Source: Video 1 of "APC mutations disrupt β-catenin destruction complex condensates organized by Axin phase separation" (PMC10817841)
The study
The authors work on the β-catenin destruction complex, the protein assembly that targets β-catenin for breakdown in the Wnt pathway. They express tagged Axin, APC and partner proteins in human cell lines, image them live or fixed, and also examine patient and mouse tissue.

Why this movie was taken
It is part of the basic description of how Axin behaves in living cancer cells. SW480 human colorectal cancer cells transiently overexpress Axin with the red fluorescent protein pScarlet at its N-terminus. Red should therefore be tagged Axin; the grey image appears to be transmitted light (not stated). One panel, confocal with a 63× oil objective, at 37 °C. The methods give 561 nm laser scanning every 3 s for 3 h, but the file has only about 152 frames, so the time between movie frames is unsure. No clock or scale bar is visible in the frames checked.

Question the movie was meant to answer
How is tagged Axin distributed in the living cell, and does that distribution change over time?

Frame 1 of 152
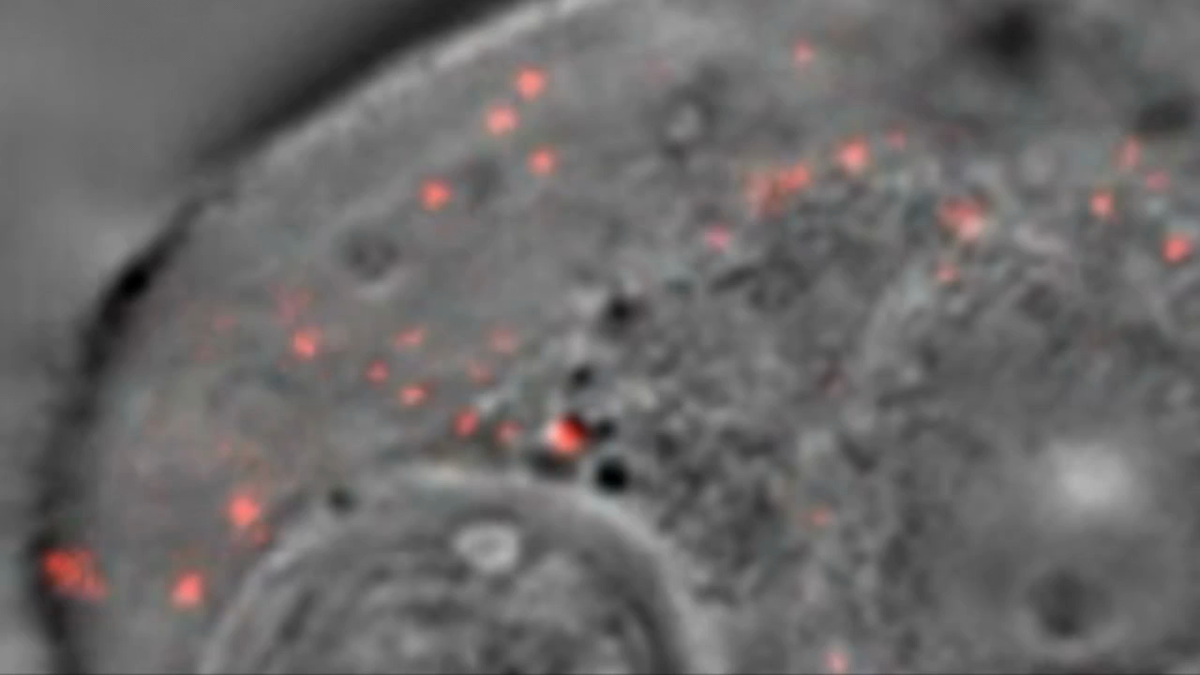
In this SW480 colorectal cancer cell, tagged Axin is already gathered into many separate cytoplasmic assemblies, with little signal visible between them. Axin is the scaffold of the destruction complex: it brings APC, GSK3 and CK1 together with β-catenin, which is phosphorylated, ubiquitinated and sent to the proteasome. From other work, Axin molecules join through their DIX domains in rapid, reversible polymers (PMC3352083), and these weak, multivalent contacts can build micrometre-scale or smaller puncta, especially when Axin is overexpressed (PMC7562749). SW480 cells carry truncated APC, so their own complex works poorly and β-catenin accumulates.

The puncta range from faint specks to bright bodies. They lie in the smooth peripheral cytoplasm, along the border of the granular central cytoplasm, and in an irregular cluster at the cell edge. One of the brightest sits among dense granules, perhaps lipid droplets or lysosomes. The two large rounded compartments both hold a pale inclusion, so either could be a nucleus; they contain few or no puncta, consistent with mainly cytoplasmic Axin.

The uneven sizes could reflect assemblies that grow, fuse or exchange molecules, but also fixed aggregates or bodies partly out of focus. The coming frames can test this: whether puncta move, merge, split or stay put.

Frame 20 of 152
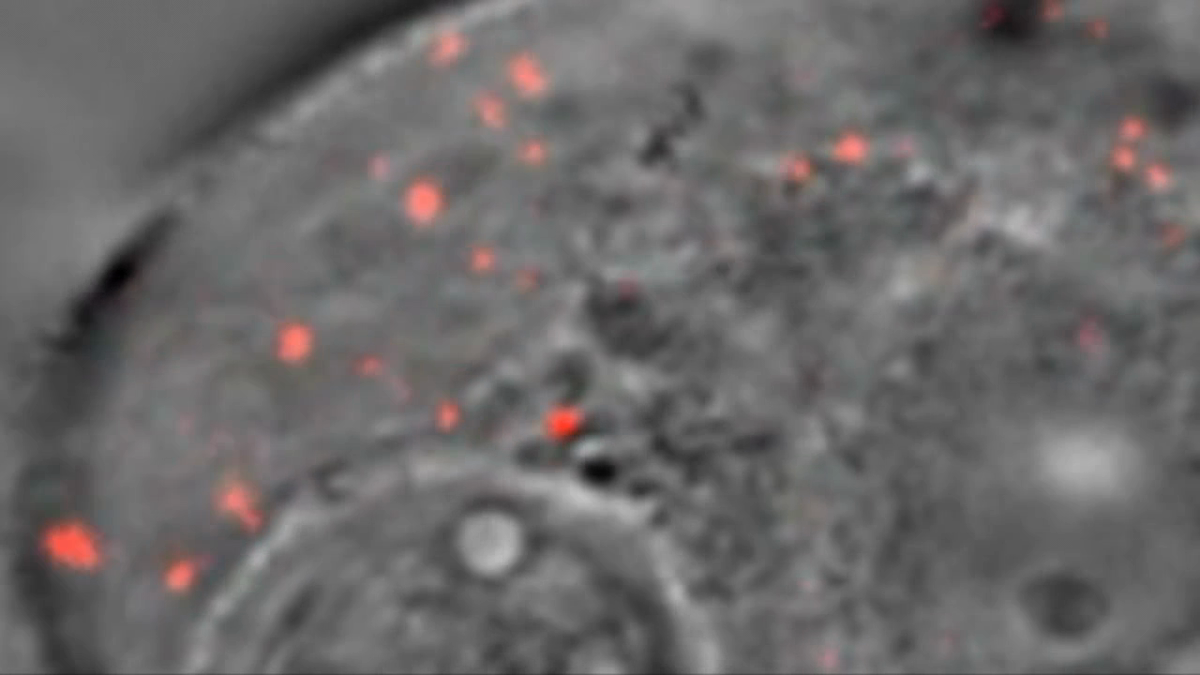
The Axin assemblies turn out to be long-lived but not fixed in composition or place. Many keep their position relative to neighbours, including the bright body beside the dark granules and the pair next to the large rounded compartment, so they are probably held by crowded cytoplasm or cytoskeleton.

Two puncta in the smooth cytoplasm become brighter and rounder, one at frame 4 and the other at frame 12, and both stay so. The faint specks near the second disappear, and a clumped group bordering the granular cytoplasm is reduced to fewer spots. This fits small assemblies coalescing or feeding larger ones through Axin's reversible DIX contacts, but no merger is resolved, and drift through the thin confocal plane could also explain it.

The cluster at the cell edge is the most dynamic: compact at frame 2, it is loose by frame 5, regathers, is missing at frame 11 and is compact again by frame 16. A separate diffuse group appears farther along the margin at frame 8, while the edge cluster is still bright, and fades by frame 16, so it is not the cluster relocated. An absence lasting a single image fits membrane movement carrying assemblies through focus at least as well as disassembly and reassembly.

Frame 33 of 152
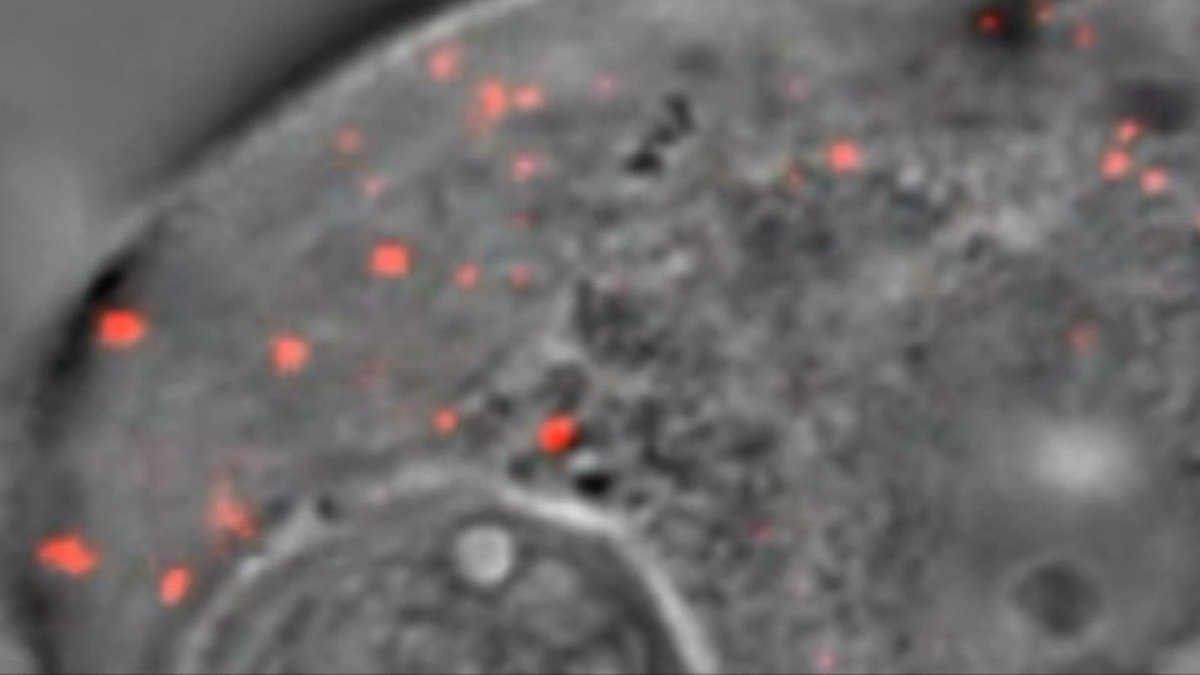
Axin gathers into a large assembly beside the cell margin. Nothing distinct is there at frames 20–21; then a faint, speckled cloud appears at frame 23, brightens into an elongated, uneven body by frame 27, and becomes compact and rounder by this frame. The earlier edge body persists, so this is not simply its relocation. Specks coalescing through reversible DIX contacts would explain the sequence, and rounding hints at liquid-like behaviour. However, a diffuse group lay along nearly the same stretch of margin at frames 8–14, so an already formed cluster may have left the focal plane and returned; the source of the added Axin is not seen.

Another bright body, in the smooth cytoplasm, shifts inward in a step while its small neighbour barely moves, then shifts sideways away from it. The two come close without merging, so proximity alone does not ensure fusion. The uneven motion probably reflects cytoplasmic crowding or cytoskeletal pulling.

The ragged group beside the large rounded compartment stays loose and fainter, so not every cluster compacts on this timescale. The body by the dark granules remains stable.

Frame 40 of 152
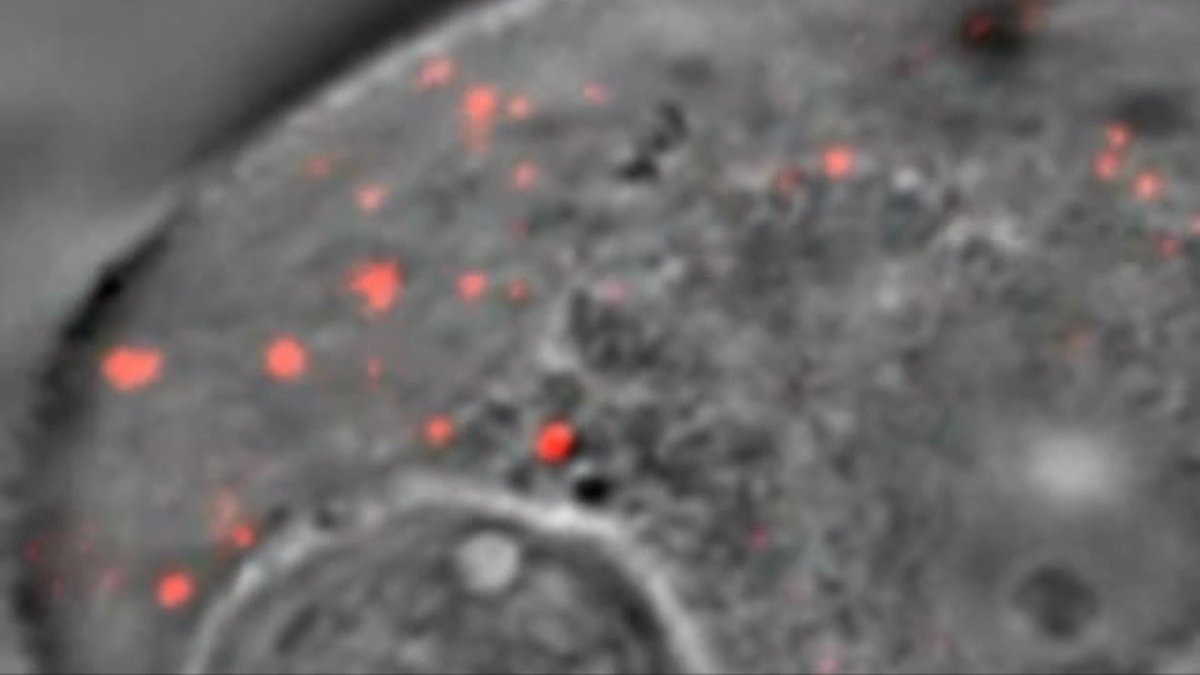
Axin assemblies can come apart or be lost as well as build up. One of the two large bodies at the cell margin stretches slightly by frame 35, then gives way in a single step, by frame 37, to a scatter of faint specks that does not regroup by this frame. Nearby assemblies stay bright, so bleaching or a whole-cell focus shift is unlikely. Weak, reversible DIX contacts would allow rapid dispersal, but the specks hold only about a tenth of the signal seen just before, so most of this Axin has left the thin confocal plane or become too dilute to see.

Meanwhile, the large body in the smooth cytoplasm moves and expands into an irregular, lobed shape. It may have taken in unseen smaller assemblies, or be several packed together. Its failure to round up here weakens the earlier suggestion of simple liquid-like behaviour. The other marginal body shifts along the edge and stays intact, and a neighbour farther inside becomes rounder and brighter. In the ragged group by the rounded compartment, a compact spot emerges within persistent haze, suggesting partial condensation.

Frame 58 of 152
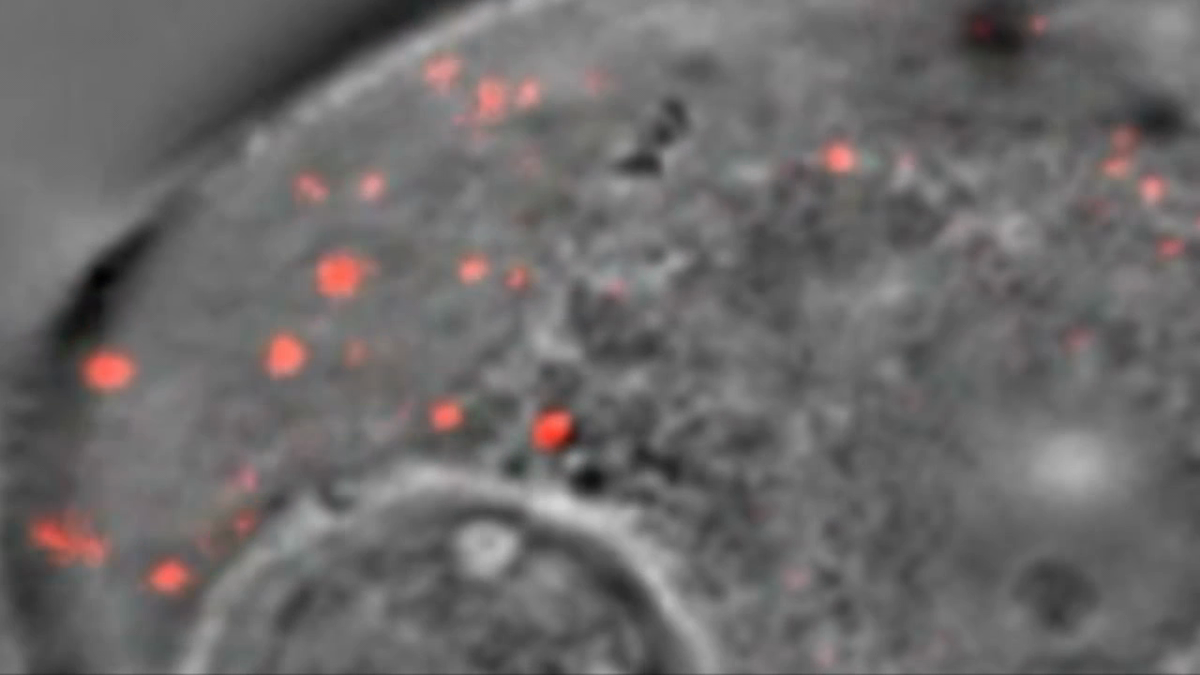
Axin assemblies switch between compact bodies and speckled clouds in place. The lobed body in the smooth cytoplasm is round by frame 41, so its lobed shape was temporary. It then moves toward its bright neighbour, looks smallest when closest (frames 44–45), and is full-sized again as it withdraws at frame 46, without the two touching. Around frame 52 it gives way to a broad scatter of faint specks, and by frame 55 a compact body is back at nearly the same spot, while its neighbour hardly changes. At the cell margin, the scatter left by the lost body fades out, returns as a cloud by frame 48, and is a dense, elongated streak by frame 58.

Reversible DIX contacts could let Axin disperse and recondense locally. However, so quick a return to the same place also fits a body moving briefly out of focus, with its dim blur showing as specks; this weakens the case for true disassembly at the margin.

The other marginal body changes from elongated to rounder by frame 48, probably relaxing in a liquid-like way. The group by the rounded compartment fades to faint spots, so its partial condensation did not last.

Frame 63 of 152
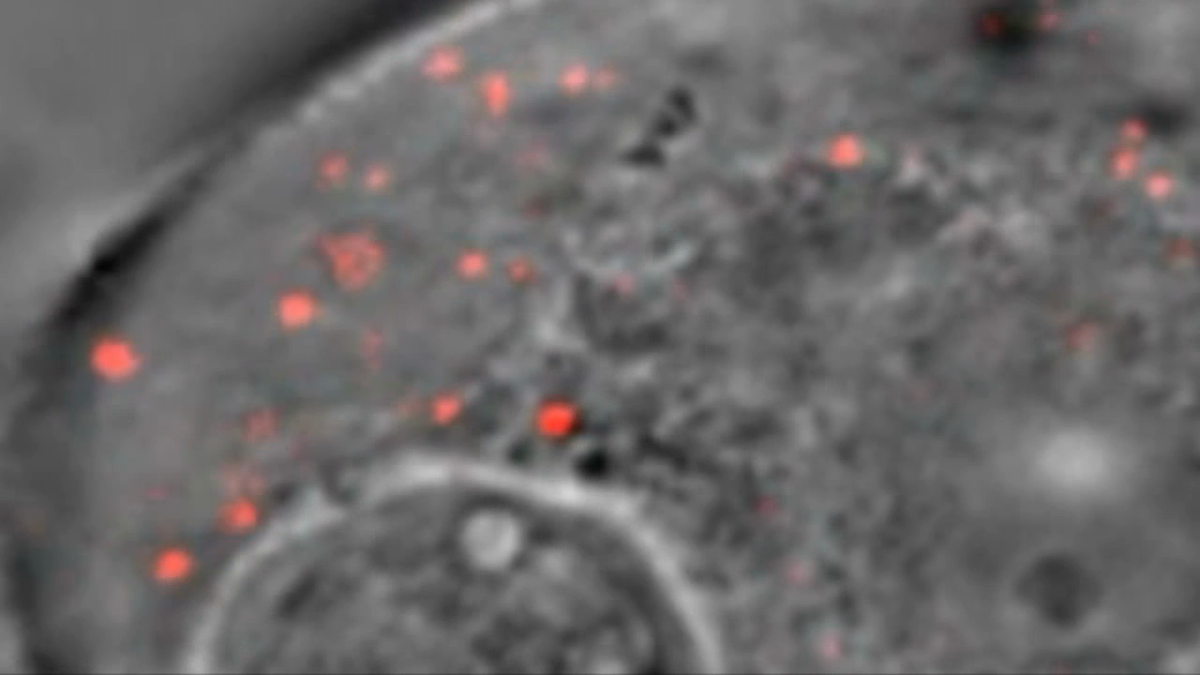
Axin is condensing in one place while loosening in others within the same cytoplasm, so each assembly seems to follow local conditions rather than a cell-wide signal. The recondensed streak at the cell margin was short-lived: it breaks into specks by frame 59 and is gone from frame 60 onward. The large body in the smooth cytoplasm becomes lobed at frame 60, then opens into a dimmer, slightly broader mesh that persists to frame 63, its second loosening. Its neighbour stays compact and steps toward it at frame 63 without touching.

By contrast, the loose group beside the rounded compartment spreads into a haze at frames 61–62, then gains a compact spot, repeating its earlier partial condensation.

Reversible DIX contacts could permit such switching, with Axin retained locally between states. The mesh could also be the dim edge of a body moving vertically, though the steady neighbours exclude a general focus shift. Near the upper membrane, one punctum leaves its ragged cluster and pairs with another speck without visibly fusing, so assemblies can also change neighbours.

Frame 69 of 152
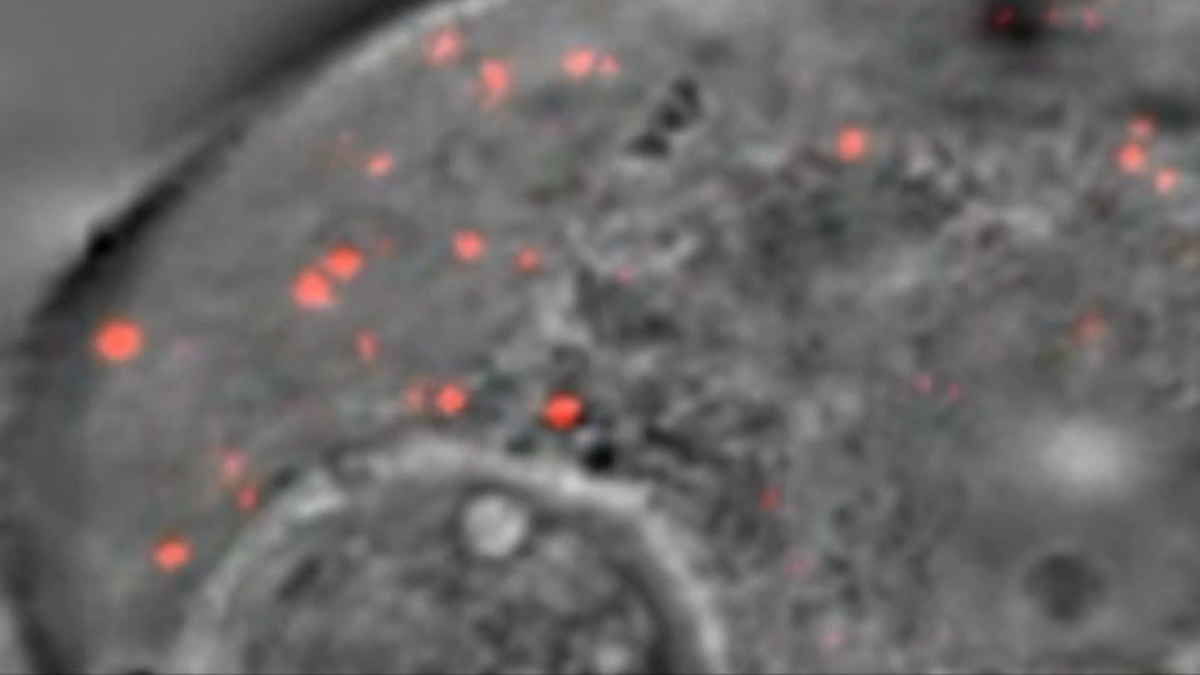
Two large Axin assemblies come into contact without merging. The mesh in the smooth cytoplasm condenses abruptly at frame 65 into a bright, round body, completing its second loosening and recovery. By frame 66 it and its neighbour have closed in, and from frame 67 they touch as a doublet. Both lobes and the notch between them are still there at frame 68 (frame 69 repeats that image), and the recondensed lobe looks about a quarter smaller than before contact. Low-viscosity droplets would be expected to round up quickly, so these bodies may be gel-like and slow to relax, or docked without exchanging material; two images of contact are too few to decide. They could also lie at slightly different depths, which would explain the smaller lobe too.

The assembly beside the rounded compartment goes the other way: its compact spot breaks up at frame 65 and leaves faint spots, while a hazy patch nearby fades by frame 66. Reversible DIX contacts could allow both changes, though local vertical movement remains possible. The intact edge body and the body by the dark granules argue against bleaching.

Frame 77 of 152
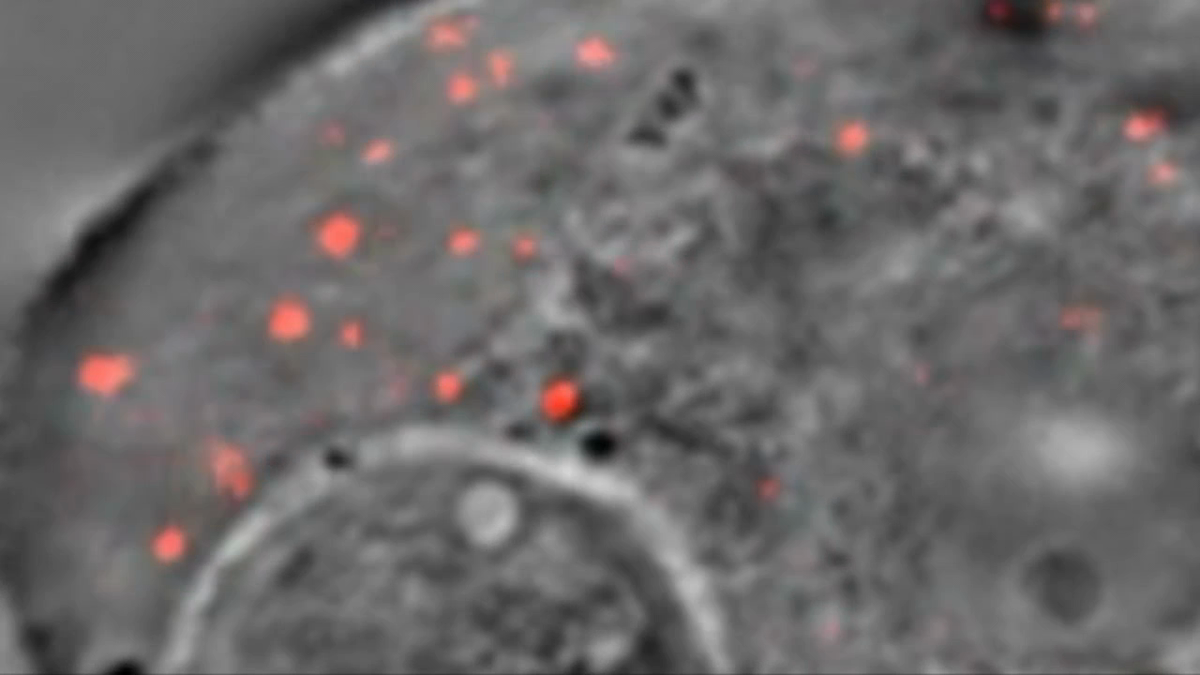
Contact between the two large Axin assemblies is reversible. The doublet separates by frame 70, and both bodies stay compact and bright afterwards. They approach again at frame 76 and part by frame 77. This weakens my suggestion of slow fusion: they probably touched without joining, or passed at different depths. The smaller lobe looks larger and rounder as soon as they part, which favours a depth or overlap effect over lost material.

Smaller assemblies may behave differently. At the far side of the granular cytoplasm, two adjacent puncta become one elongated body at frame 74, and it persists. Near the upper membrane, a punctum and its satellite are a single body by frame 76. DIX-mediated coalescence could explain both, though no joining neck is resolved.

Beside the rounded compartment, the faint spots spread into a haze, then a speckled cloud, which tightens into a denser streak by frame 77. Axin recurs there, so a local pool or an anchored assembly probably persists between bright states. The edge body shifts along the margin and becomes irregular without dispersing.

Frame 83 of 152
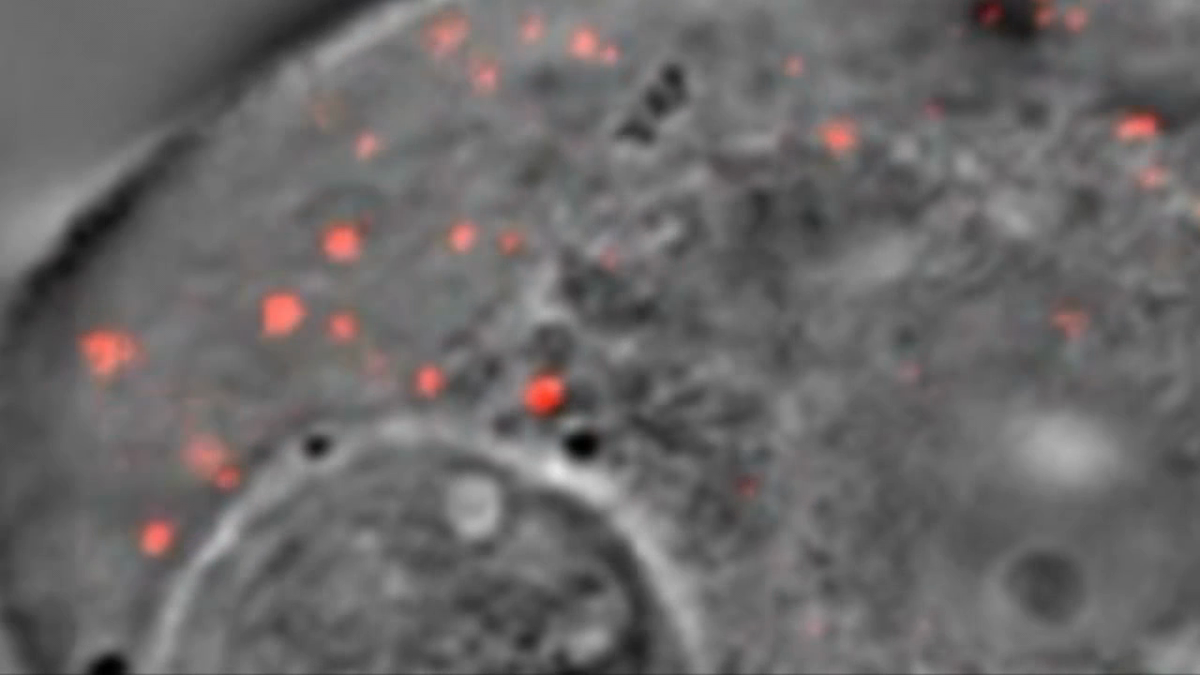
Small Axin assemblies join and part again, so coalescence here is not always lasting. Near the upper membrane, two neighbouring puncta loosen at frame 79, and at frame 80 a single larger, brighter body lies between their former positions. By frame 81 only a fainter spot remains there, with a new punctum nearby. Weak, exchangeable DIX contacts could allow such brief fusion and splitting, though overlap or vertical movement in the thin focal plane could mimic it. The bright punctum alongside also regains a small satellite by frame 82; if this is the earlier pair, their apparent merger was not permanent.

The edge body briefly rounds up at frame 79, then loosens into a ragged outline by frames 82–83. Beside the rounded compartment, the streak does not consolidate: it resolves into a haze with a separate compact spot, which persists to frame 83. Loose and dense Axin thus sit side by side. The two large bodies stay apart, and the elongated body at the far side of the granular cytoplasm persists, so stability differs between assemblies.

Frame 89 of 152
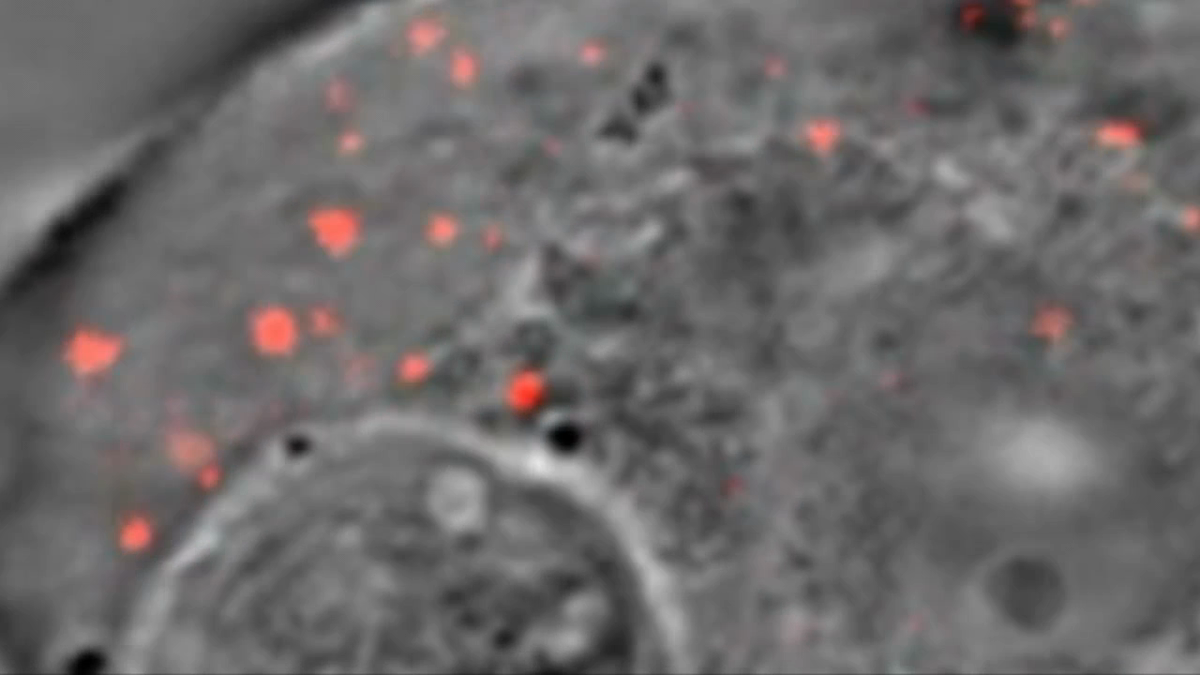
A large Axin assembly appears to take up a small neighbour and then release one. In the smooth cytoplasm, the satellite beside the larger of the two big bodies disappears at frame 84, just as that body bulges toward where it lay and gains about as much outline area as the satellite had. By frame 86 the body is round with a small punctum at its side, which then moves off and stays fainter and looser. Reversible DIX contacts would permit such partial fusion and budding, and the fainter remnant could mean that some Axin was kept. But overlap at different depths is not excluded: the body had already begun to enlarge before the satellite vanished, and the other big body grows by a third at frame 89 with no visible donor.

The edge body tightens abruptly at frame 86, stays compact, then becomes slightly angular by frame 89. The other large body rounds up and then turns lobed at frame 89, so compact shape is again temporary.

Beside the rounded compartment, haze and compact spot still coexist without blending. Near the upper membrane, two puncta are lost by frame 87, including the brighter member of the pair; its satellite does not brighten, which argues against merger and leaves dispersal or movement out of focus.

